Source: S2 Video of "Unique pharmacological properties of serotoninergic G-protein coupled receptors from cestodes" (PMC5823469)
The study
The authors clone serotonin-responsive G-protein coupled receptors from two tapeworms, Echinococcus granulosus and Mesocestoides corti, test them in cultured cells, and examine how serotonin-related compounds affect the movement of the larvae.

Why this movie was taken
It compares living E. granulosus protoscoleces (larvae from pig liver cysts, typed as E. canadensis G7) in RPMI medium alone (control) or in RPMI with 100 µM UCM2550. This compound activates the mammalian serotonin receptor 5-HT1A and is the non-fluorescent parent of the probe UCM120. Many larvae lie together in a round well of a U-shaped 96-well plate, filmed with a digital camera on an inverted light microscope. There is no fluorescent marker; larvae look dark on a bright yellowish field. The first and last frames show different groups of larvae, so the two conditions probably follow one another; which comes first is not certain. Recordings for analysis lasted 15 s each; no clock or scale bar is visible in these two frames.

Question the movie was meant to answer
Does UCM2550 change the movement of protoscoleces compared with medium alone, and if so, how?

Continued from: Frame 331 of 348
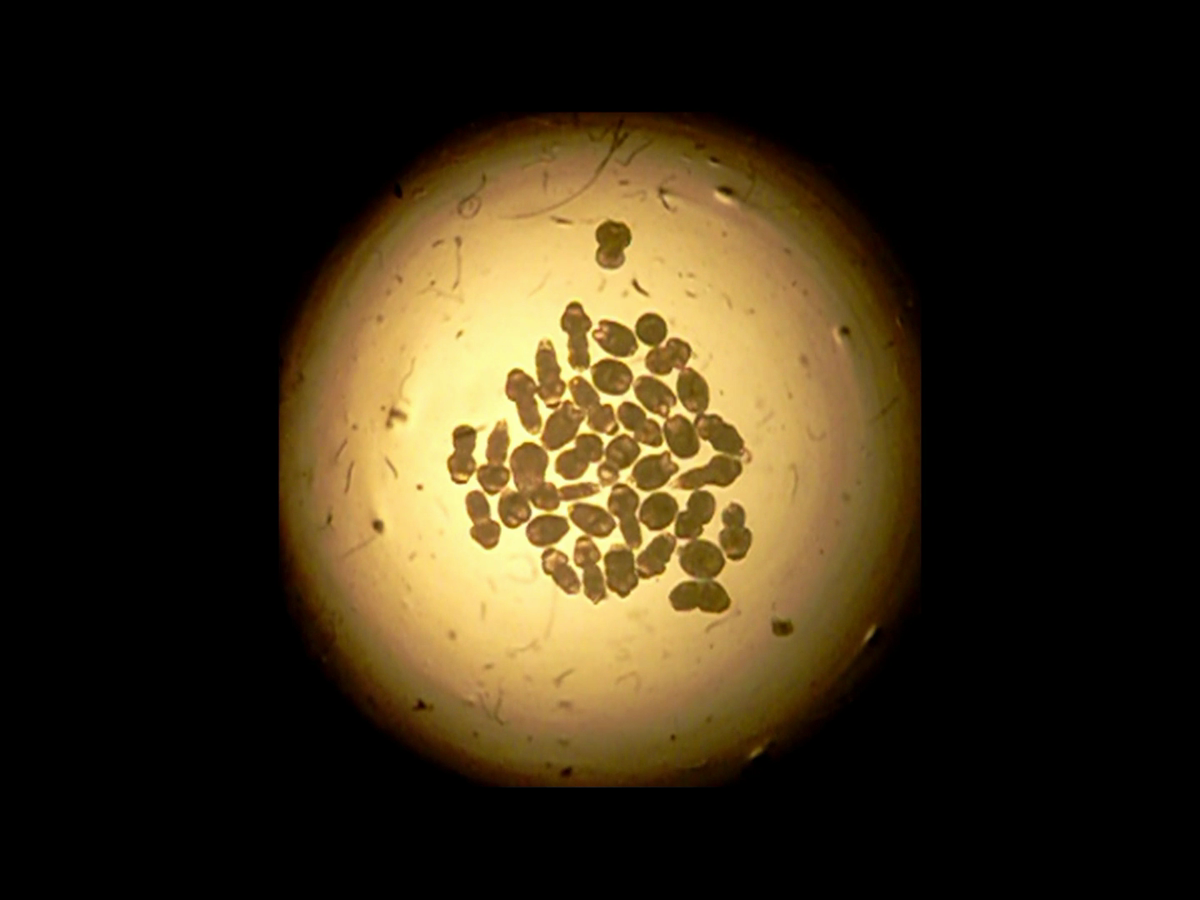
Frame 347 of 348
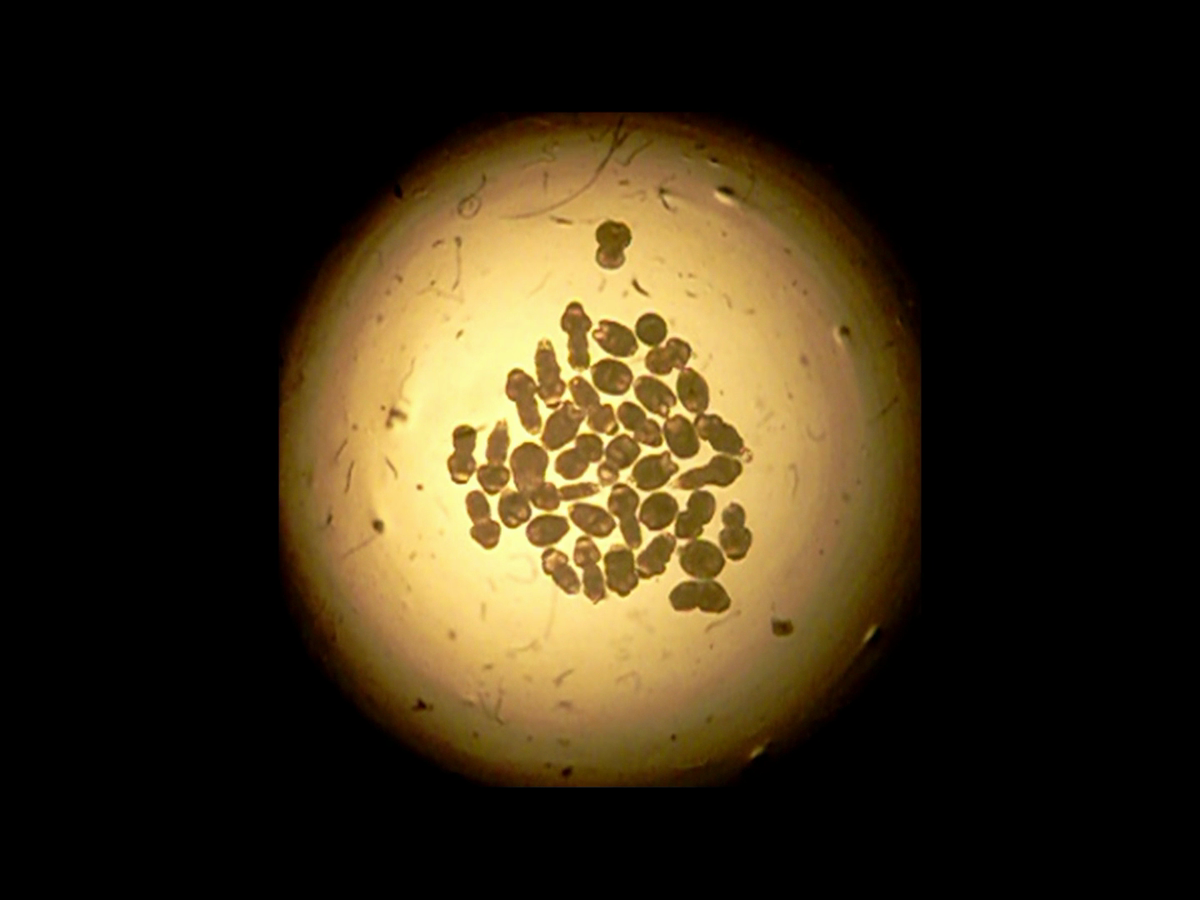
The larvae in UCM2550 stay almost motionless to the end, about 165 frames after they first appeared. The isolated larva, the tapered one and the everted larvae around the edge keep their outlines. The rim of the clear bulge on the tapered larva's neighbour moves out by no more than about a pixel, though its centre looks clearer as that larva's end eases slightly away, so the bulge may be opening or simply shifting into view. In a clip of similar length, everted control larvae stretched or shortened by 10 to 20% or bent back and forth, against about 3% in the most changed treated body measured. The movie therefore supports a group-wide suppression of motility, though from one group per condition.

In a schistosome, serotonin raises cyclic AMP through a 5-HT7-like receptor, and losing that receptor makes larvae underactive (PMC3894222). UCM2550 could quiet these larvae by occupying such a receptor without activating it. Alternatively, it could activate an inhibitory one: this tapeworm has a 5-HT1-type receptor in its nerves, expected to lower cyclic AMP (PMC8584985). Both are guesses, and toxicity at 100 µM remains possible. The movie shows loss of visible movement, not its receptor, its reversibility or whether the larvae survive.

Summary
*Echinococcus* protoscoleces change shape by playing longitudinal muscle, which shortens the body, against circular muscle, which narrows and lengthens it. In flatworms generally, serotonergic nerves help drive this muscle, usually by excitation.

In medium alone (frames 1 to about 180), everted larvae bent, stretched and shortened in place. The isolated larva lengthened by about 14% by frame 45, then drew back. The large elongated larva at the group's edge swung its front sideways by about 10 degrees by frame 89, straightened and bent again by 151, and swung back by 180. One at the side shortened by about a fifth, mostly between frames 84 and 111. Most compact larvae changed little, and none travelled or clearly everted. The last control frame jumps because footage was evidently cut, not because larvae twitched.

A different group, in UCM2550, appears at frame 182. Everted and compact larvae alike then held their waists, tips and angles to frame 347, with no cycle of contraction and extension. Only a faint, one-way creep remained, at most about 3% of body length in the most changed body measured. Their mixed postures fit loss of rhythmic muscle drive better than uniform spastic contraction. The frames carry no clock, so durations in seconds and the time since drug addition are unknown.

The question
The movie answers partly. UCM2550 is associated with a near-complete loss of visible movement: over 44 frames, outlines in the treated group change about a twentieth as much as in the control. The direction of the effect is clear in these clips. Both repeat frames in a similar regular pattern, which suggests equal playback speed but does not prove it.

Its cause is not. There is one group per condition, with no view of the treated larvae before exposure, no washout and no viability test. Blocked excitatory serotonin receptors, activated inhibitory ones, off-target action and toxicity all remain possible, and small internal movements of a tucked-in scolex could be missed.

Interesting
1. Everted, two-lobed bodies seem commoner in the UCM2550 group than among the mostly compact controls. The compound might promote eversion or relax muscle that holds the scolex in, or the samples may simply differ. Confidence is low. Filming the same larvae before and after addition, and counting postures blind, would test it.

2. Control larvae cycle independently: neighbours are often in different phases, and some stay quiet. Each probably has its own rhythm, with activity linked to eversion. Confidence is moderate for the asynchrony and low for the link, because compact bodies hide internal movement. Tracking isolated larvae through spontaneous eversion, with higher magnification of the scolex, would test it.

3. Treated larvae are not perfectly still. A two-lobed body in the middle of the group slowly shortens by about 3%, and a clear bulge beside the tapered larva looks slightly more open by the end. Weak residual muscle tone, passive settling, a stalk remnant or a tegument bleb signalling damage could explain these. Confidence in any is low. Longer recordings, dye-exclusion staining and washout, compared with untreated larvae, would separate damage from reversible quieting.

